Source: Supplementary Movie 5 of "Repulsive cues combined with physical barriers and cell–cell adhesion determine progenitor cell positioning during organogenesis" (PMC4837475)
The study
The authors use primordial germ cells (PGCs) in living zebrafish embryos as a model for how progenitor cells are positioned at the site where an organ, here the gonad, develops. They combine live imaging, changes in gene function and simulations.

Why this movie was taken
It follows PGCs relative to the developing gut in wild-type embryos, after the PGCs have reached the gonad region. PGCs carry EGFP (green) and the gut tube carries DsRed (red); the transgenes are probably kop:egfp-f-3'nos3 (membrane EGFP) and sox17:dsred, as named for a related movie. SiMView light-sheet microscopy, single panel, dorsal view, anterior up. Imaging starts at 26 h post fertilization; the printed clock runs from 0 to 82 min over 42 frames, so about 2 min per frame. Scale bar 25 µm. The coloured dots and lines (magenta, pale blue, pale pink, yellow) are tracks of four selected cells, added in ImageJ; they are not fluorescence.

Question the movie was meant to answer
How do individual PGCs move over time, and how do their paths relate to the position of the gut tube?

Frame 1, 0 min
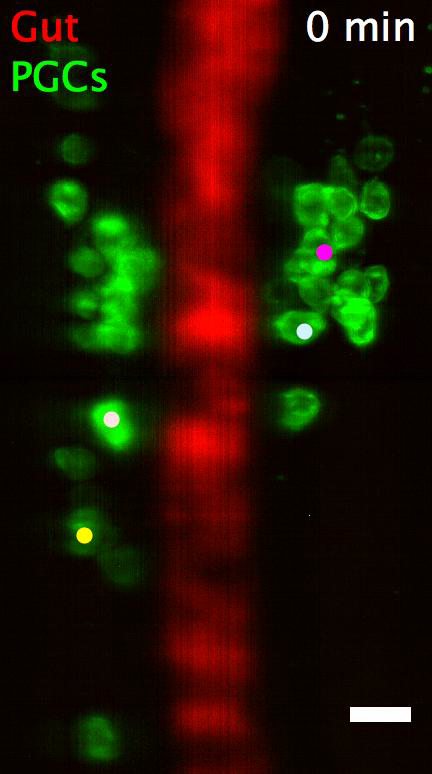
Zebrafish primordial germ cells (PGCs) inherit germ plasm, form far from the future gonad, and migrate individually. Earlier work shows that they advance by blebbing, pressure-driven bulges of membrane, and follow the chemokine Cxcl12a through its receptor Cxcr4b. By about one day they gather in two groups beside the midline, where somatic cells will later join them to build paired gonads; around then the guidance cue is reported to cease being expressed there (PMC8260996). The developing gut runs between these groups. The movie asks whether PGCs settle once they arrive or keep moving, and whether the gut influences where they can go, perhaps as a physical barrier.

At 26 h the PGCs have already sorted into bilateral groups flanking the DsRed-labelled gut tube, and none lies clearly across it. Membrane EGFP outlines tightly packed, rounded cells, about 12–17 µm across, on one side; the opposite group is too blurred to resolve every boundary. Several PGCs remain separate, mostly posterior to the clusters, so positioning is incomplete or loosely held. The tracked cell at the posterior edge of the sharper cluster tapers toward the gut, which might be a protrusion, but one frame cannot show movement. Unlabelled tissue probably fills the narrow gaps between PGCs and gut, so direct contact cannot be assumed.

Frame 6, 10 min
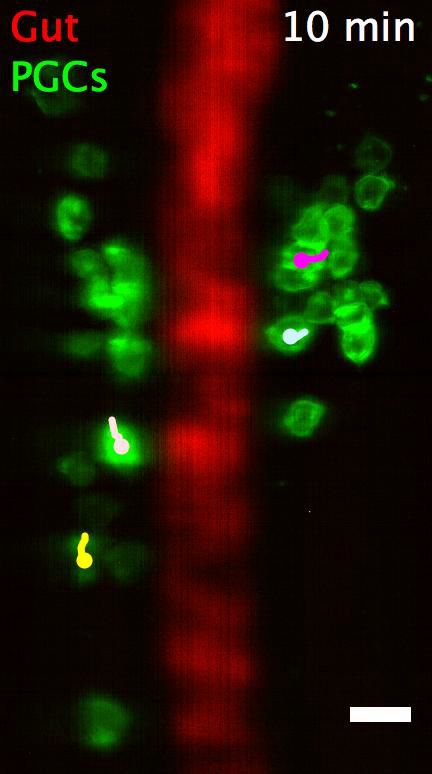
The PGCs are still motile after reaching the gonad region. The four tracked cells have each moved about 6–12 µm in 10 min, up to roughly one cell diameter. On one side, the two cluster cells move toward the gut and slightly posterior; on the other, the two separate cells move mainly posterior, along it. The gut shifts far less, and the most posterior PGC moves anteriorly, so uniform drift of the embryo cannot explain these paths. Many neighbours do share a posterior shift, however, so local tissue movement or crowding may contribute.

The clusters loosen and rearrange, which suggests that contacts between PGCs are weak enough to allow movement. The cell tapering toward the gut now advances that way while its tip changes shape, supporting the earlier idea of a protrusion. Blebs probably drive this, but two-minute sampling is too coarse to follow most of them. No PGC has entered the gut territory; ten minutes is too short to show that it acts as a barrier.

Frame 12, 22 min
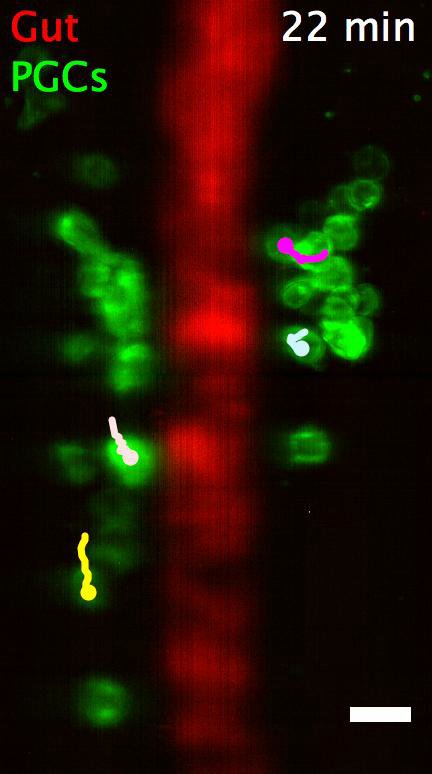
One PGC has reversed its polarity beside the gut, the first hint here that the gut region limits how far PGCs can go. The cluster cell that was tapering toward the gut stops within a few micrometres of the DsRed signal at about 12 min. It then rounds up and moves back roughly 7 µm, away from the gut and posteriorly, and its pointed extension now faces away from the gut. In other work, PGCs alternate between directed runs and pauses in which they lose polarity, so this could be a spontaneous turn, a response to a physical obstacle or a response to a local cue; attraction to Cxcl12a is less likely if its expression here has already ended, as reported (PMC8260996).

The other cluster cell turns anteriorly while still nearing the gut, so the posterior shift seen earlier cannot explain its path. On the opposite side, one tracked cell creeps toward the gut's edge, while its neighbour travels about 13 µm posteriorly, parallel to it. Further forward, a separate PGC elongates toward its cluster by 22 min, perhaps to rejoin it. Still, no PGC crosses the gut.

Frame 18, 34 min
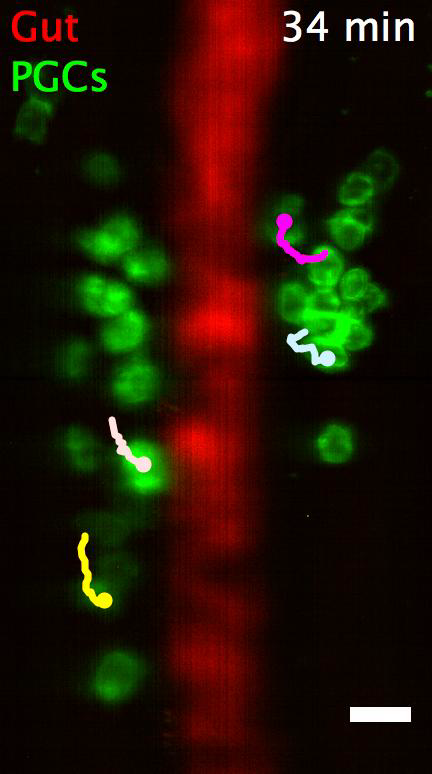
The PGCs stay on their own sides of the gut while their paths diverge, as expected for independently migrating cells confined by a shared boundary. The cluster cell that had approached the gut now turns anteriorly and travels about 10 µm along its edge, mostly after 28 min. It keeps moving, but its direction has become parallel to the gut, as if deflected. The cell that reversed earlier continues about 11 µm away and rejoins its cluster, so its turn was sustained.

On the opposite side, the PGC nearest the gut creeps up against it without entering, and the yellow-tracked cell bends from its parallel course toward the gut. Further forward, an untracked PGC emerges from its group and advances its leading edge about 8 µm toward the gut. Part of these sideways shifts is tissue drift, since the gut itself moves about 2.5 µm the same way; drift cannot explain the anterior turn. That side's cluster now appears as rounder, more separate cells, suggesting loose adhesion, although changing focus may contribute. A physical barrier fits, but a local repulsive cue remains possible.

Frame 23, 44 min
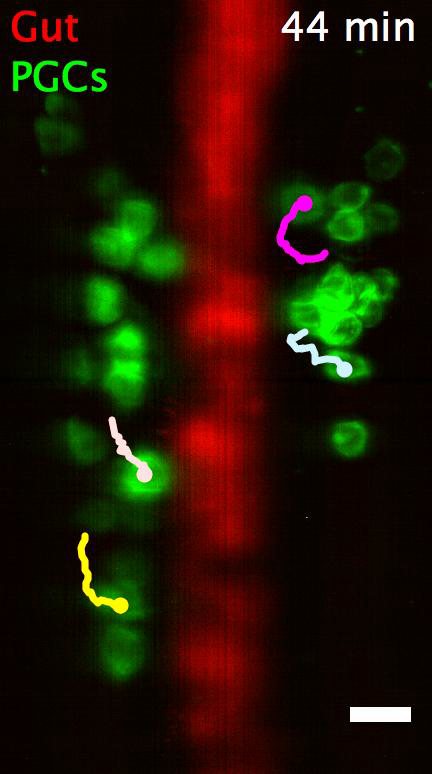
An untracked PGC reaches the gut: in the blurred group, the cell that left its neighbours advances another 7 µm until its leading edge meets the DsRed edge by about 42–44 min. It is the closest approach so far, yet the cell stops there instead of crossing. On the opposite side, the PGC deflected along the gut travels another 7 µm anteriorly while curving about 8 µm away from it. Gut and many PGCs shift sideways together by about 2.5 µm, so drift explains part of that curve and of the yellow-tracked cell's sideways path. The pale-pink-tracked PGC beside the gut does not follow the shift and slides about 4 µm posteriorly, without entering. The most posterior PGC moves about 11 µm anteriorly, closing on the yellow-tracked cell; drift cannot explain these opposed paths.

Meanwhile PGCs keep exchanging neighbours, so the groups look like loose gatherings of motile cells. In the sharper group, the main cluster draws together into a denser mass and a gap opens between it and a few anterior PGCs, while the cell that reversed earlier slips out from its posterior edge. Across the gut, one PGC parts from a neighbour and closes up against the next cell posteriorly. Weak adhesion, crowding or a shared cue could each produce such clustering.

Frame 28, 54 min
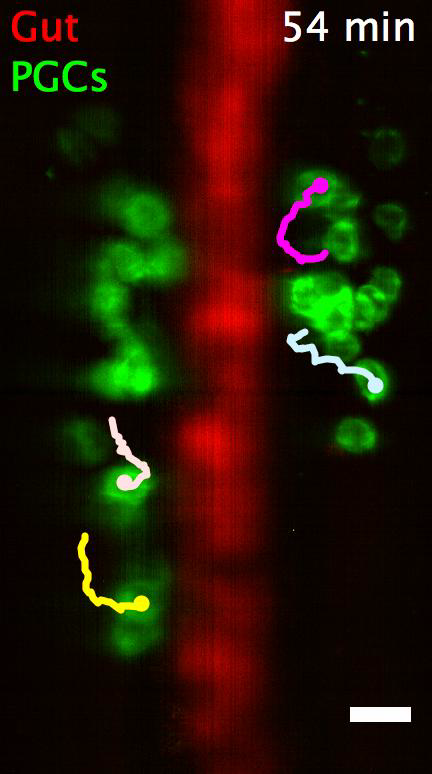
A second PGC has now turned back at the gut, on the opposite side from the first, so reversal here is less likely to be one cell's chance turn. The pale-pink-tracked cell, pressed close to the DsRed edge, starts retreating after about 46 min and ends roughly 8 µm farther away. The gut barely shifts over these 10 min, and the yellow-tracked cell on the same side moves about 9 µm toward it, so tissue drift explains neither path. Repolarization after meeting a barrier fits, as does a spontaneous turn or a local repulsive cue. Contact does not force an immediate turn, however: the untracked PGC that reached the gut further forward holds its leading edge there throughout, without crossing.

The first cell to reverse travels another 14 µm away and pulls clear of its cluster, which itself opens between a dense mass near the gut and a looser lateral group. The PGC deflected along the gut moves about 10 µm anteriorly and laterally, closing up with the anterior cells. The PGCs thus still disperse and regroup within each side, probably through weak, reversible contacts.

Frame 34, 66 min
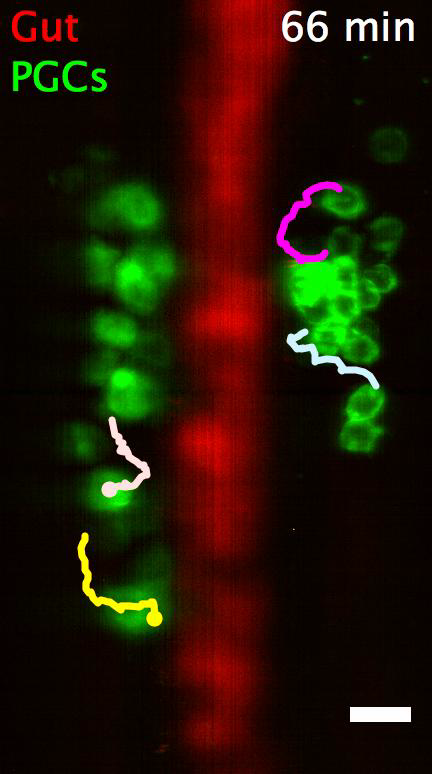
The PGCs still turn independently but stay on their own sides, and the fourth tracked cell now changes course beside the gut. The yellow-tracked cell moves about 5 µm closer to the DsRed edge, then its track swings posteriorly and covers some 5 µm along the gut in the last two minutes. The most posterior PGC merges with it in this blurred view at just that time, so the swing is less certain than the earlier turns. The pale-pink-tracked cell retreats another 7 µm, making its reversal sustained. Further forward, the untracked PGC at the gut begins to draw back after about 64 min, having held its front there for some 20 min. The gut hardly shifts, so drift explains none of these paths. A physical barrier fits, though local repulsive cues remain possible.

Within each side, contacts keep re-forming. An anterior PGC moves posteriorly into the dense cluster by about 60–62 min, closing the earlier gap, and the cluster then lengthens along the gut. The first cell to reverse turns posteriorly and presses against a previously solitary PGC, so leaving the cluster was not lasting isolation. Mutual adhesion could produce this pairing. The first deflected cell moves farther laterally until its track ends near 60 min.

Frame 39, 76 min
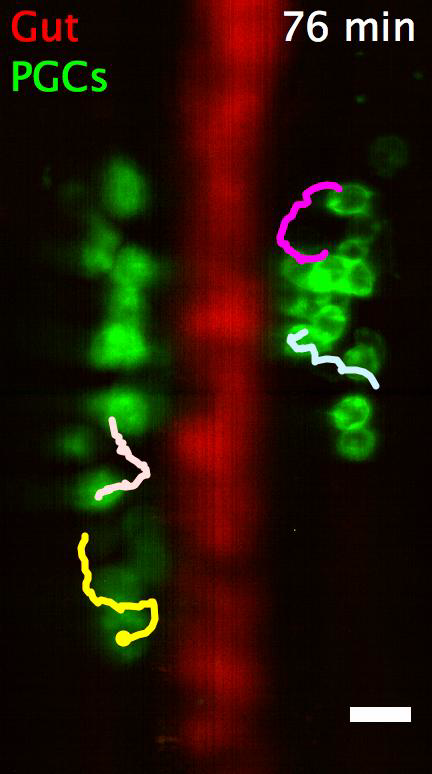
The PGCs nearest the gut are now leaving it. The yellow track completes a U-turn: it curves posteriorly, then runs steadily away from the DsRed signal, ending about 15 µm from its 66 min position. This path rests on the authors' assignment, because the yellow-tracked cell and the PGC that had come up from the posterior overlap until about 76 min. The pale-pink-tracked cell retreats another 5 µm before its track ends near 72–74 min. Further forward, the untracked PGC that had pressed against the gut withdraws its front by a further 7 µm or so, although part of this could be the dim cell leaving focus. The gut hardly moves and nearby PGCs shift only about 2–4 µm, so local drift explains only part of this. Three tracked cells have now turned back and one was deflected, which strengthens the barrier idea, although a repulsive cue is not excluded.

The groups also keep remodelling. The dense cluster loosens until individual membranes reappear, and a cell at its posterior, lateral edge separates. Across the gut, several PGCs line up into a chain parallel to it. The posterior pair stays in contact while moving, so some contacts last longer than others.

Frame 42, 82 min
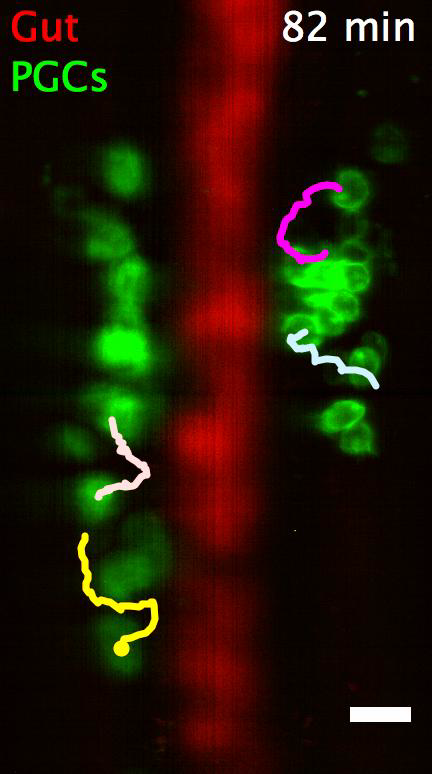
The PGCs remain motile and confined to their own sides to the end, so arrival at the gonad region has not fixed them in place. The yellow-tracked cell ends its retreat from the gut, moves about 4 µm posteriorly by 78 min, then hardly advances. This would fit the run-and-pause behaviour described for PGCs, although four minutes is short.

In the posterior pair across the gut, the anterior partner, which is the first cell that reversed, elongates and extends its front about 6 µm back toward the gut while keeping contact. Turning away is therefore not a lasting change of direction, and PGCs may approach the boundary repeatedly. The dense cluster closes up again as its posterior cells move anteriorly, showing that its loosening was reversible.

Over 82 min, cells approach, turn and regroup, yet none visibly crosses the gut, even the one that pressed its front to the gut edge. This supports a barrier that keeps motile cells in two groups. In a companion movie, PGCs of an embryo lacking the gut occupy one loose group across the midline, which points to the gut itself. Other work reports that PGCs lose their actin-rich front on touching the gut and form a new one facing away (PMC8260996); this movie has no actin marker to show that.

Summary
Zebrafish PGCs stay motile after reaching the gonad region; position is maintained by confinement rather than arrest. At 0 min they already form two groups flanking the DsRed-labelled gut. In other work, PGCs move by blebbing, alternate runs with pauses and follow Cxcl12a on the way, but guidance cues are reported to cease at the target by the end of the first day (PMC8260996); none of these mechanisms is resolved here.

Tracked cells cover roughly 50–80 µm of path in 54–82 min, about 0.7–1 µm/min, while the gut drifts about 6 µm sideways, mostly between 10 and 44 min. One cell approaches the gut and reverses from about 12 min. Another turns anteriorly along it from about 22–28 min, then curves away. Across the gut, a third reverses after about 46 min and a fourth makes a U-turn after about 64 min, although it overlaps a neighbour then and its identity rests on the authors' track. An untracked PGC presses its front to the DsRed edge by about 44 min, holds it there for some 20 min and then withdraws about 10 µm. Meanwhile the clusters repeatedly tighten and loosen (dense at 44 min, looser at 54 and 76, closing again by 82), so contacts are probably weak and reversible. At 82 min both groups remain on their original sides.

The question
Individual PGCs move continually and largely independently, with changes of direction near the gut. Three tracked cells approach it and turn back; one is deflected along it before curving away. No PGC visibly crosses. The movie answers the descriptive question clearly: the complete tracks at 66 and 82 min show the turns, 22 and 44 min show the approaches, and 0 versus 82 min shows both groups still separated.

Alone, it answers only partly whether the gut causes this: four selected tracks in a dorsal view, without depth, leave repulsion and spontaneous turning open. Companion movies favour a barrier. A control embryo keeps two PGC groups for over 3 h, whereas PGCs in an embryo lacking the gut spread as one loose group across the midline. In another, a PGC that touches the gut forms a new actin-rich front facing away about 4 min later. Lasting Cxcl12a guidance is unlikely at this stage. Repulsion by tissues that express lipid phosphate phosphatases is reported around the gonad region (PMC8260996) and could add to confinement.

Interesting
1. Tracked cells turn with their centres roughly 11–18 µm from the half-maximum DsRed edge (7–13 µm from its faint fringe), about one to two cell radii, yet one untracked PGC brings its front right up to the edge. Some cells may meet unlabelled tissue or matrix, others the gut itself. Confidence is low to moderate, because the edge is blurred and depth is unknown. Labelling basement membrane and mesoderm, with three-dimensional distance measurements, would test this.

2. The most posterior PGC travels about 35 µm anteriorly by 44 min while the yellow-tracked cell moves posteriorly, so they converge and overlap in view by 64–66 min. Stragglers may be drawn to a shared cue or to other PGCs, or may meet by chance. The convergence is clear; its cause is uncertain. Imaging a Cxcl12a reporter, and PGCs in embryos with uniform Cxcl12a, could distinguish these.

3. Clusters loosen and re-form within tens of minutes, yet one posterior pair stays together from about 62 to 82 min; in a companion movie a PGC pair stays in contact for about two hours before parting. Adhesion may vary between cells or over time, although crowding could contribute. Confidence is moderate. Tracking all cells and reducing E-cadherin in PGCs would test it.

